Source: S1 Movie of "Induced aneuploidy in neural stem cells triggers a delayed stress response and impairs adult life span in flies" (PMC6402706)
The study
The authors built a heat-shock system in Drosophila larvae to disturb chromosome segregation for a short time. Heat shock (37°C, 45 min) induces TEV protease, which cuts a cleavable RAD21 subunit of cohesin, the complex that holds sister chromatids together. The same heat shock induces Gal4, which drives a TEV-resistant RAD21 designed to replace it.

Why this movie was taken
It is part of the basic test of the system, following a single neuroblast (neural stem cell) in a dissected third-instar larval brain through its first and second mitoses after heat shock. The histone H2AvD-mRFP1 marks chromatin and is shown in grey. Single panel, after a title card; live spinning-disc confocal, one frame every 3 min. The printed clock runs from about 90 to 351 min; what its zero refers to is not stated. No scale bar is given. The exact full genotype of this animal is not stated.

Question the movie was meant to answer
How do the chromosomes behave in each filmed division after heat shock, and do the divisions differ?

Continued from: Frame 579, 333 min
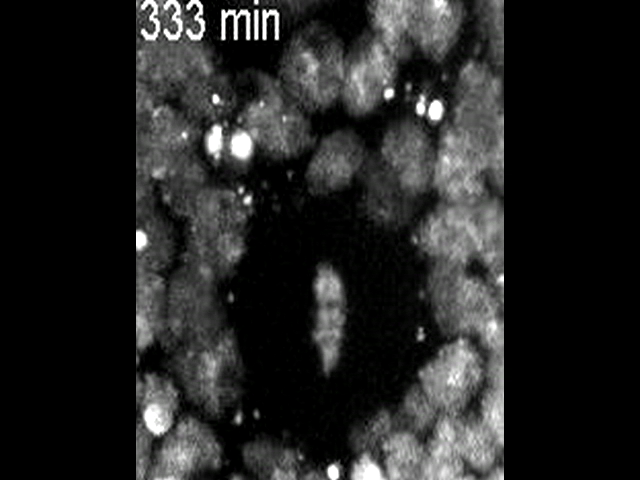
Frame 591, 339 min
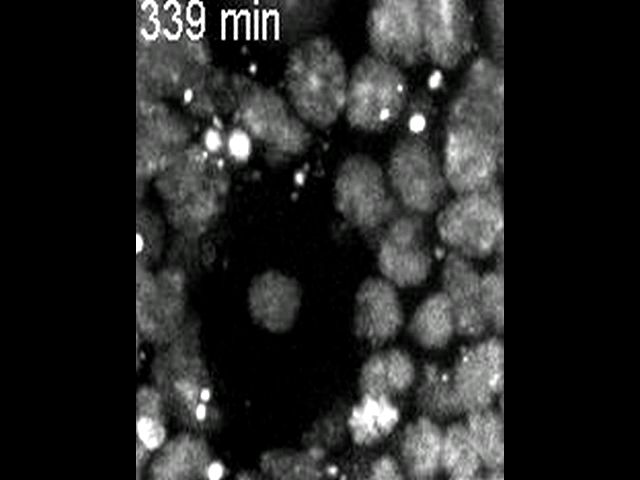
The neuroblast completes its second filmed chromosome segregation in order: between 333 and 336 min the metaphase plate parts into two compact sets of similar size. H2AvD-mRFP1 shows no lagging rods or bridge between them in this plane. Anaphase began within about 12 to 18 minutes of envelope opening, against more than 50 minutes of arrest without a plate before, so the checkpoint was probably satisfied this time. That is still slower than wild-type neuroblasts, which exit mitosis about 6 to 7 minutes after envelope opening in one study [PMC4660220]; slow alignment, an altered chromosome set or imaging conditions could contribute. Sister pairs joined by TEV-resistant RAD21 could align under tension, then part when separase cut that cohesin. Clean segregation would still copy any chromosome errors inherited from the first division.

By 339 min one set has become a smooth, round nucleus in the large dark cytoplasm, presumably the renewed neuroblast. On the far side two small nuclei lie along the division axis, an oval one nearer and a compact, brighter one beyond it. The farther one suits a freshly separated set better, because sisters keep moving apart, but neighbours enter focus at this step, so the ganglion mother cell is not yet certain. No furrow is visible. The division axis points away from the earlier possible ganglion mother cell, leaving that identification doubtful.

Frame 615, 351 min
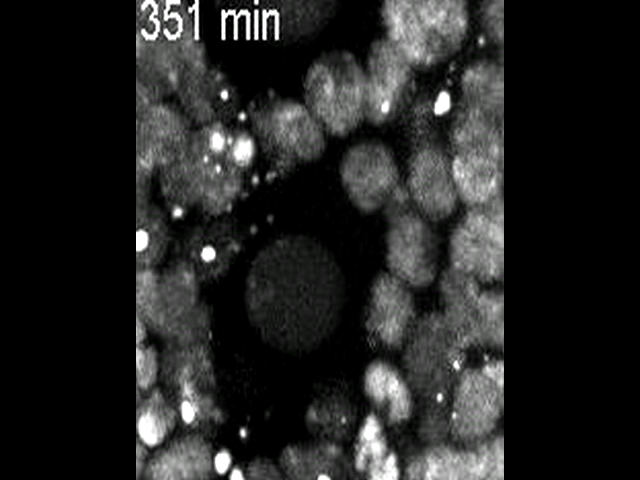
The neuroblast has finished its second filmed mitosis and is rebuilding an interphase nucleus. From 339 to 351 min its H2AvD-mRFP1 domain grows about 1.7-fold in diameter, mostly in the first 6 minutes, and dims as the chromatin decondenses and nuclear import probably swells the envelope. The nucleus is single and smooth, with no micronucleus in this plane. That fits clean segregation but does not prove it, since the first, disordered mitosis also ended in one round nucleus.

The round nucleus farther along the division axis swells in step with the neuroblast and loses about half its brightness, while the oval one between them stays constant. Shared timing of decondensation makes the rounder one the likelier ganglion mother cell nucleus, and the oval one a neighbour.

Below, one small nucleus becomes lobed and brighter, probably condensing, beside a very bright, changing body; mitosis or death is possible for either.

Overall, the movie contrasts prolonged scatter with timely alignment and separation, consistent with restored cohesion but silent on chromosome number.

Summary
Cohesin holds sister chromatids together so that opposing spindle pulls align them, and separase then lets them part. Heat-induced TEV should remove that hold, and resistant RAD21 can rebuild it during the next S phase. H2AvD-mRFP1 shows the neuroblast in interphase or early prophase at 90–105 min. Its nuclear haze is gone by 108 min, so the envelope has probably opened. For about 50 minutes its condensed chromosomes or chromatids scatter, regroup and scatter again without forming a plate, probably under checkpoint arrest. They gather into a star by 159 min, contract into one compact mass displaced toward one side by 162 min, and lie in one round nucleus by 165 min. A long interphase of about 150 minutes follows, probably including replication and renewed cohesion, though neither is labelled. Condensed threads fill the still-intact nucleus at 318 min, and the envelope apparently opens by 321 min. A ragged plate at 327 min narrows by 333 min and splits into two compact sets by 336 min. The renewed neuroblast nucleus swells from 339 to 351 min, in step with a smaller nucleus along the division axis that is probably the ganglion mother cell's.

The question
The divisions differ clearly. In the first (108–162 min), chromatin stays scattered or clustered, with no plate or two-set anaphase at any sampled time; 117–123, 144–150 and 159 min show this best. In the second, chromosomes align within about 9 minutes of envelope opening, at 327–333 min, and separate by 336 min, with no visible laggard or bridge in this plane.

The movie therefore answers clearly for chromosome behaviour in this one cell, but only partly for the mechanism. Cohesin, sisters, kinetochores and spindle are unlabelled, and no unheated control is shown. Loss and rescue of cohesion is the best explanation, and embryonic cells with TEV-cut RAD21 behave much like the first division [PMC2258333]. Unequal inheritance is inferred; chromosomes were not counted. The recording resets between 156 and 159 min, so pieces lost at that step cannot be followed.

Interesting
1. The neuroblast leaves its first mitosis after about 50 minutes without alignment. The checkpoint may erode as unstable attachments form and break. The delayed exit is clear; the cause is moderately likely. Imaging cyclin B and Mad2, with and without Mad2 function, would test it.

2. Interphase lasts about 150 minutes, long for a cell type that divides about every 1.3 to 1.6 hours in culture [PMC3832664]. Chromosome imbalance, DNA damage, heat stress or imaging could slow it. The duration is fairly sure, the cause unknown. Compare heat-shocked cells lacking TEV, adding S-phase (PCNA) and DNA-damage reporters.

3. Scattered chromatin repeatedly regathers in one part of the cell, as a rosette at 150 and 156 min and a star at 159 min, and that group becomes the displaced mass at 162 min. Single chromatids may collect near one spindle pole, which could bias inheritance toward one daughter. Confidence is low, because pieces leave the focal plane. Full-depth imaging with labelled centrosomes, centromeres and cortical polarity, followed by chromosome counts in both daughters, would test it.

